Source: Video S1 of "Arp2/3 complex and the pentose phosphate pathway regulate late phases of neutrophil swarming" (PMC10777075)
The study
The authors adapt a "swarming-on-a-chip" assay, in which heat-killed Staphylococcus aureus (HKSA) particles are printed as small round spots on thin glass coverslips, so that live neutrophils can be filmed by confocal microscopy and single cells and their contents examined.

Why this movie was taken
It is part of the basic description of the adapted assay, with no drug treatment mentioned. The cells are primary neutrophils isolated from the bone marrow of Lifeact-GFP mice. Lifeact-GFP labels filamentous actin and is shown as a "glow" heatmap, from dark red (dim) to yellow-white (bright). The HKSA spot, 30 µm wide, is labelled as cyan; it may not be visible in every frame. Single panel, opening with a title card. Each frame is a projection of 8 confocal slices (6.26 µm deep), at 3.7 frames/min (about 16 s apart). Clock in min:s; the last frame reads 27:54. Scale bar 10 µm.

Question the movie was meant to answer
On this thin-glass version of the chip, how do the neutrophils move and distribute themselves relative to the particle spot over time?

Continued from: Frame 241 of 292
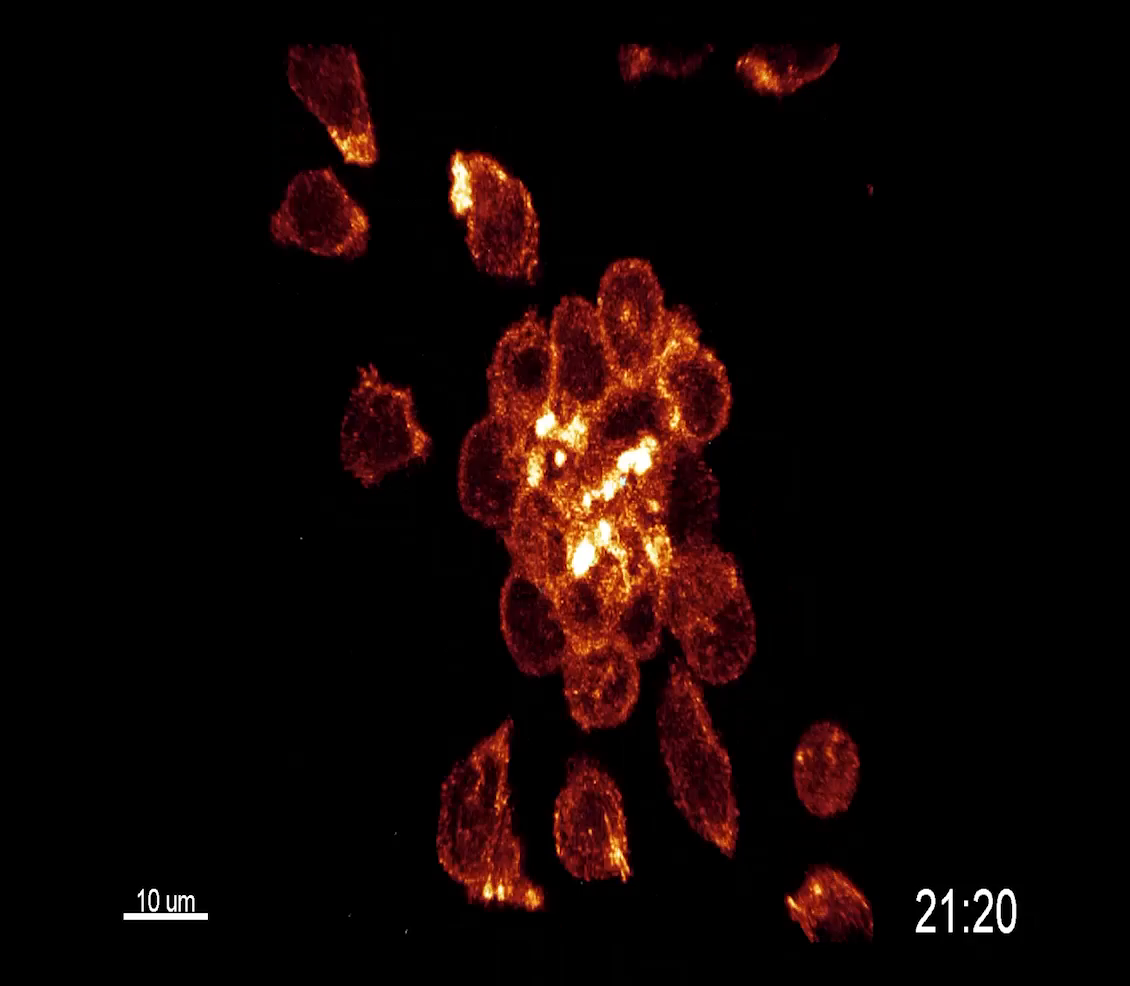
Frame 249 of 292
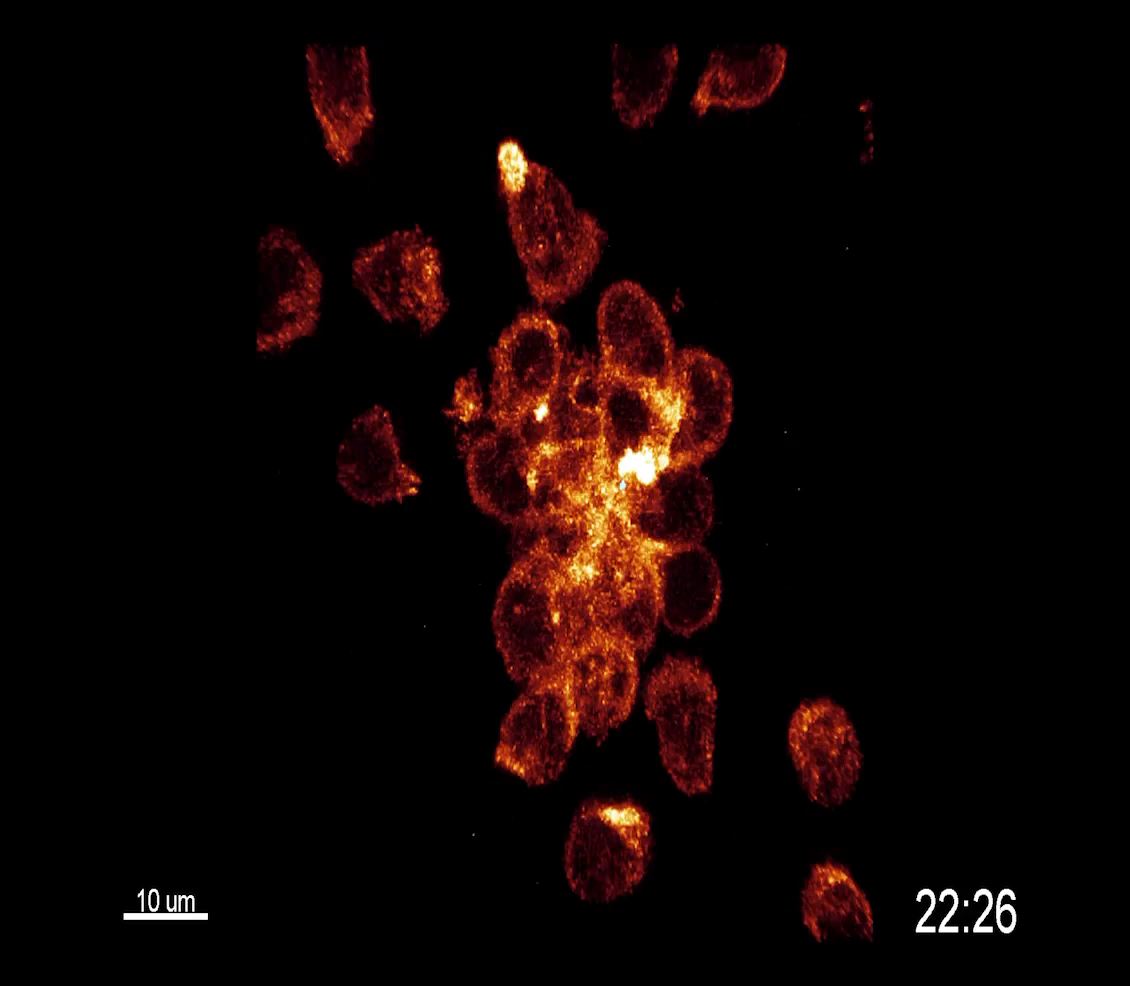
The swarm takes in another neutrophil as much of the intense actin in its core disassembles. The entrant with the pointed front moves about 10 µm in 66 s and docks, rounding up as its actin-rich rear shrinks to a small spot. Above, a neutrophil squeezes its rear into an actin-rich knob, probably a contracting uropod, and comes within about 1 µm of the rim by 22:26. Another outlier covers about 11 µm, with one more entering behind it.

Near the rim, the ragged-fronted neighbour loses its inserted tip and pulls up its rear without docking. The detached cell drops its outer actin, retreats slightly, then builds a swarm-facing cap, either a new front or the rear of a departing cell.

Most core foci give way to diffuse Lifeact-GFP around one dominant focus, suggesting that local phagocytic activity is subsiding. Only a speck of particle signal remains visible, consistent with uptake, though diffuse actin may still mask particles. A ragged actin-rich protrusion now also projects outward between two rim cells; its owner is unclear.

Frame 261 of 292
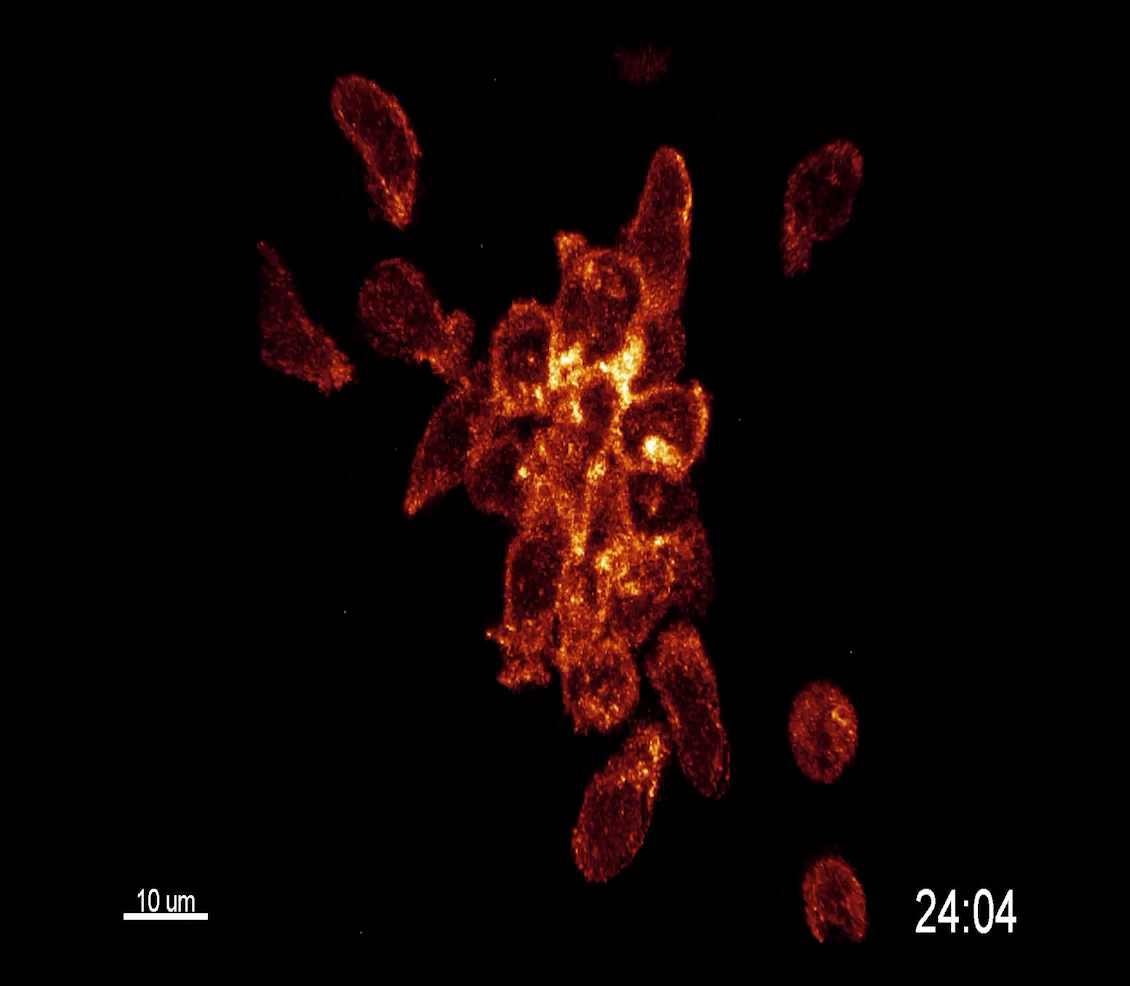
The swarm draws in neutrophils from its upper and side margins, so its attraction is still strong. The knob-tailed cell loses its bright rear actin by 22:58 and by 24:04 has probably wedged between rim cells. A follower slides in alongside, its front covering roughly 10 µm in 33 s. On one flank, a free cell joins the rim by 23:31 and then tapers outward, while its neighbour pushes out a narrow, then broader actin-rich lobe and makes contact.

The detached lower cell reaches about 8 µm from its actin-rich cap toward the swarm. That cap was therefore probably a new front, although its tip comes up beside a neighbouring cell and does not rejoin the rim. Two rounded outliers barely move, so responsiveness remains uneven.

In the core, Lifeact-GFP regroups into arcs and bands before dimming lower down, so actin activity is subsiding unevenly. Bright actin now marks crowded contacts and one focus within a rim cell, possibly a phagosome. The last particle speck is no longer visible, engulfed or masked.

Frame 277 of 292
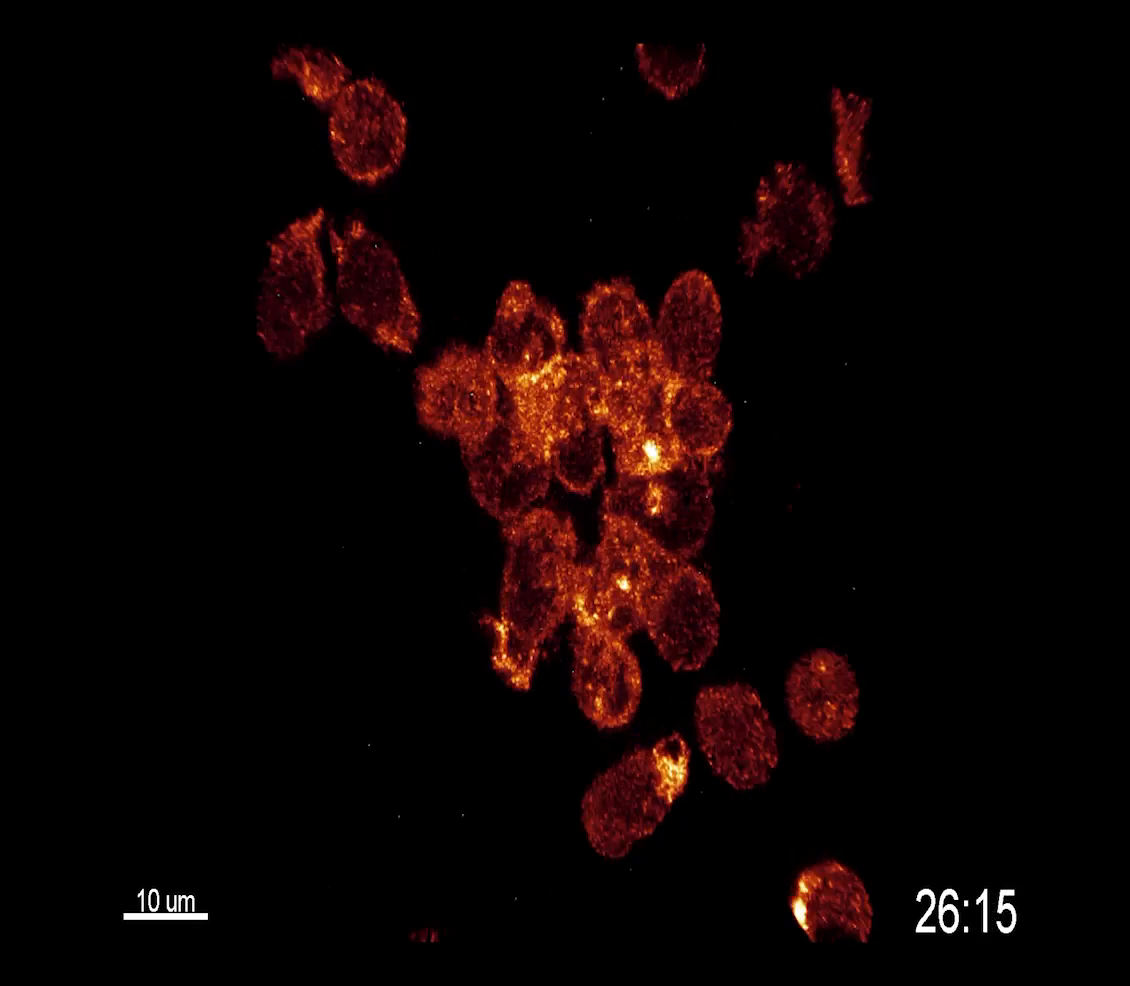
The swarm holds its members but adds none clearly, and attraction at its edge appears to weaken. By 26:15 the long follower at the top and the tapered flank cell have drawn in their tails and rounded up. The flank cell whose lobe touched the rim pulls it back by 24:37 and stays separate. Below, one neighbour withdraws and rounds, while the detached cell that had reached inward backs off, with intense actin still facing the swarm. A lower rim cell separates, then regains contact by 26:15. Desensitisation or a fading cue could explain this, although newcomers still enter the field and earlier slowdowns reversed.

In the core, actin bands disperse and dark gaps open between cells by 26:15. No particle signal shows there, which supports local uptake better than masking by actin. The bright focus I placed within a rim cell persists, but at 24:37–25:26 it lies along that cell's inner border, so a contact structure or phagocytic cup is as likely as a phagosome.

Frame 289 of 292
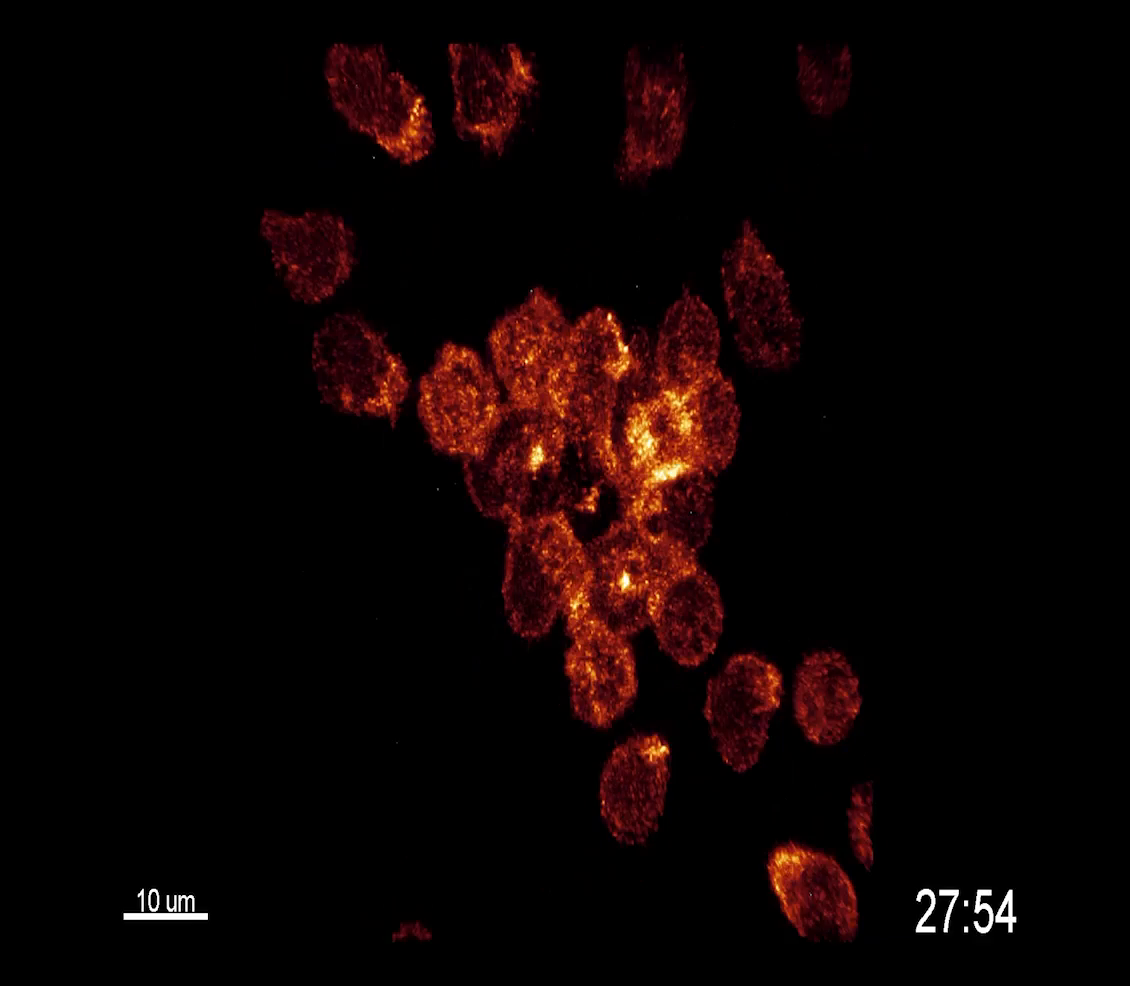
The swarm ends as a persistent cluster over the particle spot, still attracting neutrophils but gaining no clear member in this interval. Attraction had therefore not simply weakened: the separate flank cell extends an actin-rich front and touches the rim by 27:21, though a narrow gap returns by 27:54. A neutrophil opposite comes in about 8 µm, while one farther out slips back toward the field's edge. The detached lower cell sends thin actin projections toward the swarm, then withdraws them without advancing, so sensing a cue and docking remain separable. At another rim cell, a ragged actin-rich flap peels away by 26:48, shrinks to a scrap by 27:05 and is gone by 27:21, probably a retracting or shed tail.

In the core, actin-rich protrusions narrow the central gap until 27:21, before it reopens without visible particles. Local uptake remains likely. One focus newly brightens within a dim cell, while the long-lived focus spreads along a contact and broad actin builds around it by 27:54. Phagosomal actin flashes or contact remodelling could explain this; actin remains active well after particles stop being visible.

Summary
Neutrophils find immobile *S. aureus* particles, crawl to them by polarised actin assembly, and build a cluster that keeps attracting others. One cell was already on the target at 0:00, so the trigger predates filming. By 6:01 small groups handled particles at the rim, with Lifeact-GFP foci and rings that probably mark phagocytic cups. From about 7 min recruitment quickened, and by 10:24 the groups had joined across the spot. By 13:40 dim, rounded cell bodies surrounded an actin-rich core. Recruitment paused, resumed by 15:02, and continued to about 24 min as newcomers docked behind neighbours without needing particle contact. This fits a relayed attractant such as LTB4, which mouse neutrophils need to swarm against fungal targets (PMC9576560) but which is not measured here. Intense core actin peaked at about 14:30–15:35, shifted repeatedly between sites, then largely subsided after about 22 min, although some foci and contacts stayed bright. Particle signal was gone from view by 24:04. At 27:54 the cluster persisted around a small central gap, with cells still nearby and little net gain.

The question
The neutrophils polarise, converge from several sides, stop at the spot and accumulate into a lasting, compact cluster centred on it. Frames 107–133 show first arrivals, frame 161 (10:24) the merged swarm, frame 185 (13:40) the rosette, frames 195–261 outward docking, and frames 277–289 a near-plateau. The cluster's outline grows little after about 19 min, because cells pack in and some leave. Movement is uneven: early arrivals move at about 5 µm/min and later ones reach roughly 15–18 µm/min, while some cells stall, turn or detach. The movie answers the question clearly for this spot's local behaviour, but only partly overall. It shows one swarm, misses the earliest contact, has a small field and includes no particle-free control. It identifies no guidance signal.

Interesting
1. Core actin outlasts visible particles, and isolated foci still brighten at 27:54. These could be phagosomal actin flashes or contact remodelling; I am unsure. Particle signal dips under new actin at 19:58 and partly returns at 20:14, so masking is real. Early losses are not simple bleaching: one bare outlying particle kept its signal until actin ringed it at 11:29. No particle is seen leaving the swarm, although another recording of this study is titled as showing uptake and removal by individual neutrophils. Membrane and pH-sensitive particle labels with deeper stacks would test uptake.

2. Several docking cells concentrate actin in a rear knob that disappears as they round up (20:14–21:20, 22:26–22:58). The sequence is clear; a contracting uropod is likely, since mouse neutrophils retract it by RhoA-driven myosin contraction (PMC3808352). It could mark a switch from migration to retention. Imaging myosin with Lifeact, and inhibiting ROCK, would test this.

3. Docking is reversible and responsiveness differs between neighbours: a lower cell separates near 20 min, reaches toward the swarm by 24:04 without rejoining it, then withdraws. I am confident of this behaviour but not its cause. Crowding could explain it, as could GRK2-mediated receptor desensitisation, reported to arrest clustered cells while peripheral ones explore (PMC8648768). Tracking many swarms with LTB4-receptor blockade or GRK2-deficient cells, alongside a calcium or attractant reporter, would help separate them.

